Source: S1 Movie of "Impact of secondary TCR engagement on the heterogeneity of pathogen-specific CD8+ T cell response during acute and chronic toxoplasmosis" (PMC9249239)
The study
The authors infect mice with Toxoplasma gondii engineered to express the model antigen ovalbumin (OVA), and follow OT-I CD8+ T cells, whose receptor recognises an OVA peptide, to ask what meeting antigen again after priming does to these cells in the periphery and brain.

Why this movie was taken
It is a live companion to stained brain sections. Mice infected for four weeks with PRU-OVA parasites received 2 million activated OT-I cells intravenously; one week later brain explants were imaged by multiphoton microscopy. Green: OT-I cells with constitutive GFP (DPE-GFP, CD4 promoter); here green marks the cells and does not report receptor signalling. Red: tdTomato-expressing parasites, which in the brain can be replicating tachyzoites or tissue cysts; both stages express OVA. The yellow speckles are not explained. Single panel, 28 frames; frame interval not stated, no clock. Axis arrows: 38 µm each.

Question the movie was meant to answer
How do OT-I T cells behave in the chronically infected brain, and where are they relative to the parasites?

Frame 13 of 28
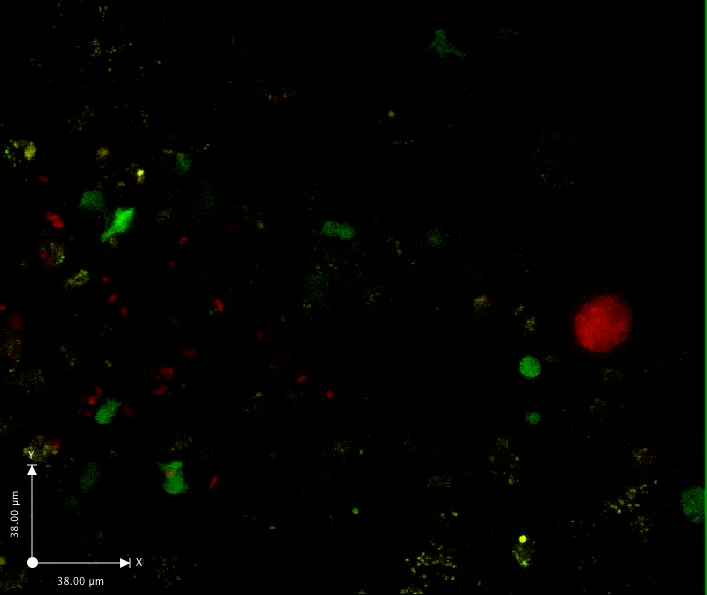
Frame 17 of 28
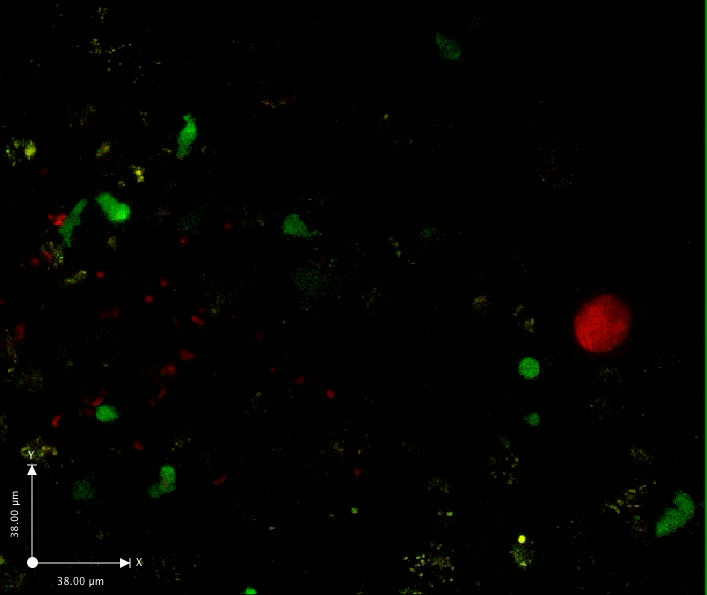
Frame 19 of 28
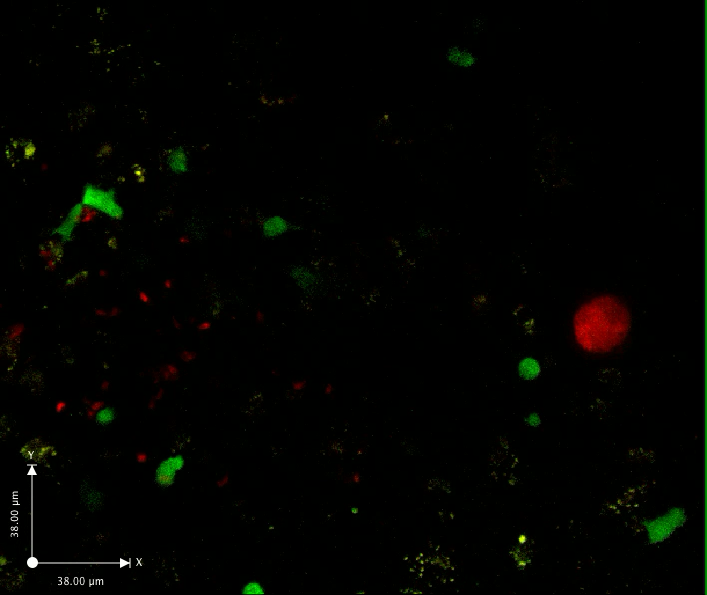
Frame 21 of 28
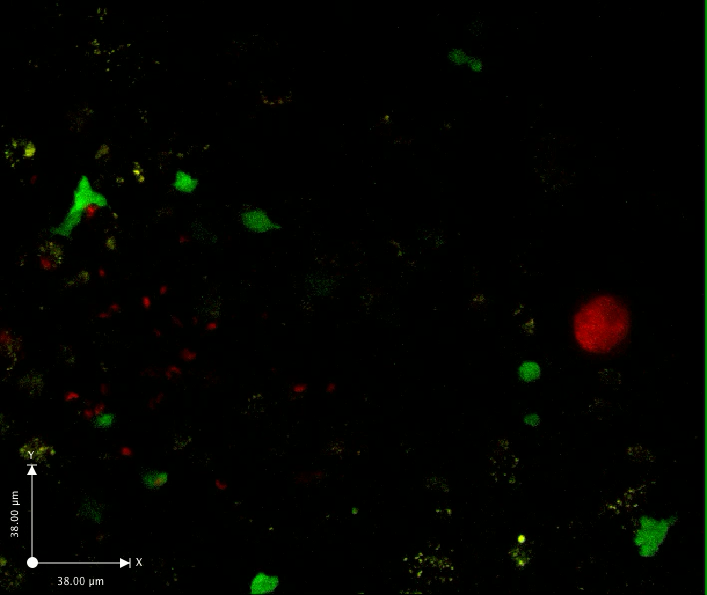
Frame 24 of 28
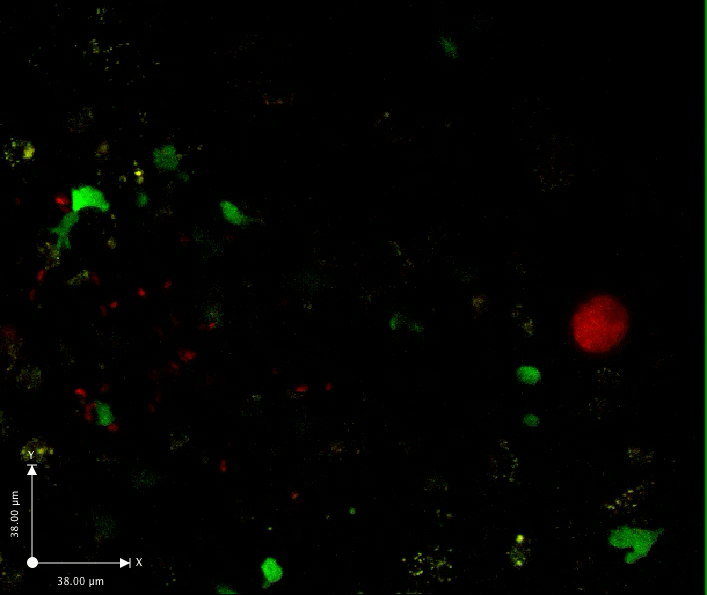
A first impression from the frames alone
A parasite cluster crosses two OT-I cells, pauses, then reverses along nearly the same line. Several tdTomato bodies move as a group by about 12 µm, stop between the two T cells, then come back about 11 µm through their junction and separate with tdTomato intact. Group movement and reversal fit an unlabelled crawling host better than several parasites gliding one way. If so, an infected mobile cell was touched by two specific T cells and left without visible damage. That could mean poor presentation, a sublethal encounter, or death too slow for this movie.

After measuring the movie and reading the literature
Parasite cluster brushes past two killer T cells
In one film of a Toxoplasma-infected mouse brain explant, one small group of parasites, probably carried inside an unlabelled crawling cell, moves up to two parasite-specific T cells, turns round and leaves still glowing red, much as earlier films of carried parasites and brief T cell contacts would predict.

What could not be shown comes first. My blind tracker does not recover this group's run: it breaks where green covers red, at frames 18 and 22-24, at all three step limits tried. The path below is hand-seeded, and I withdraw the claim that the group moves unlike other parasites here. There is also no depth, frame interval, host label or death marker.

What is seen is one event in one movie. Two to four small red bodies stay together from frame 1, rearranging within 5-12 µm. They dawdle until frame 17, run 13.9 µm rightward by frame 20, slow rather than stop beside the bright T cell, and return 13.4 µm by frame 24, about 30 degrees off the outward line. Fixed yellow specks nearby move 1-2 µm, so neither drift nor T cells sliding over a still group explains it.

An unlabelled host cell is the likeliest carrier, at about 65%. In 19 of 28 frames the group has no GFP around it; in the one infected OT-I used for comparison, GFP is strong at the red in 8 of 9 frames. So the carrier, if there is one, is not a transferred T cell. Parasites changing plane or being confused during overlap, and parasites gliding together, remain at about 15% each.

Contact is the weakest part. Green covers 56% of the red at frame 18 and 86% at 22, but copies of the group shifted at random also touch green 21-40% of the time in this crowded corner. The bright cell's concave edge stays after the group leaves. Red afterwards equals red just before, 115 against 119, though it had been 179 in frames 1-12. The parasites were therefore not visibly lost during the encounter; recognition, sublethal injury and slow death are all untested.

The source paper reports OT-I gathering at parasites, infected OT-I and round cells near a cyst. Fig 4F is a still that looks like frame 27, showing the group after the event but not its movement. I found no account of the reversal in the passages read.

The parts are known. PMC9765297 films distorting parasite packets carried by motile cells in acutely infected brain. PMC3174247 finds most OT-I contacts with CD11c cells there are brief. PMC7793284 finds one killer-cell contact is usually not enough, in another infection. What is left is one example of both together at about five weeks. Schaeffer 2009, the likeliest precedent, could not be read.

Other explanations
(1) Separate parasites entering and leaving the plane, or identity swapped during overlap, about 15%. For: no z-data, linker breaks at 18 and 22-24, red fell by a third at 13-17, similar numbers of bodies are nearby. Against: hand-tracked steps never exceed 5.6 µm, red and body count match before and after, nearest other red group about 14 µm away at 18-19 is still seen there. (2) Several extracellular parasites gliding together, about 15%. For: single bodies also move here, some linked up to 11.4 µm in 3 steps. Against: a packet stays together through a reversal; published free tachyzoites in acutely infected brain are slow and confined, but no frame interval is known here, so speed cannot be compared. (3) Inside an OT-I, about 5%. For: overlap at 15, 16, 18, 22, 23; infected OT-I exist in the movie. Against: 19 of 28 frames with no GFP, and T cells part from it. (4) T cells sliding over a still cluster: rejected, it moves against static specks, although the bright T cell also shifts left over 19-23. Separate question: overlap in depth with no real touch, about 40%, given the 21-40% shifted-copy rate. The bright cell's concave lower edge stays after the cluster leaves, so moulding is not proof. Poor presentation, sublethal hit and slow death cannot be separated.

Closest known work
PMC9765297, opened, nearest: in acutely infected mouse brain, motile infected cells carry multi-parasite vacuoles (fast group 6.30 µm/min; single tachyzoites 1.37), vacuoles become distorted with changing parasite arrangement, some carriers pause; parasites mainly in monocytes and CD8 T cells. Left as new: one such packet beside identified antigen-specific T cells, at about five weeks of infection. PMC3174247, opened: OT1-GFP cells and CD11c-YFP cells in infected brain slices; most contacts under 4 min, a smaller prolonged group, not restricted to infected cells; CD11c cells barely move (<2 µm/min). Same T cells and antigen; differs in having labelled, near-static partners. PMC7793284, opened: in virus-infected lymph node one CTL contact typically did not suffice to kill. PMC4446200, opened: infected NK cells hypermotile in vivo. PMC8410835, abstract only: sublethal CTL hits add up. PMC3321570, opened: review, cites Schaeffer 2009. Schaeffer 2009 J Immunol (T cell-parasite imaging in chronically infected brain) is the likeliest to hold this event and was not found in the open collection; PMC3704215 not open.

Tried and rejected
Outlier test against other red tracks: withdrawn, since the blind linker does not find the cluster's own run at any of three caps. Count of other large red groups (12): not used, since several sit on yellow patches or likely join different parasites (one spans 29 µm). Stage drift: local specks nearly still; the global registration in a check gave up to 6 px of x shift that local specks do not share. Red loss as a killing sign: none across contact; the loss at 13-17 came earlier, and the low of 79 at frame 22 lies under near-saturated green. Moulding as proof of contact: concavity persists. Per-frame contact: shifted-copy rate 21-40%. A check: the dim-cell mask is wrong at 18 and 28. A check: control mask missed the infected OT-I at 8-12, so only 13-21 used.

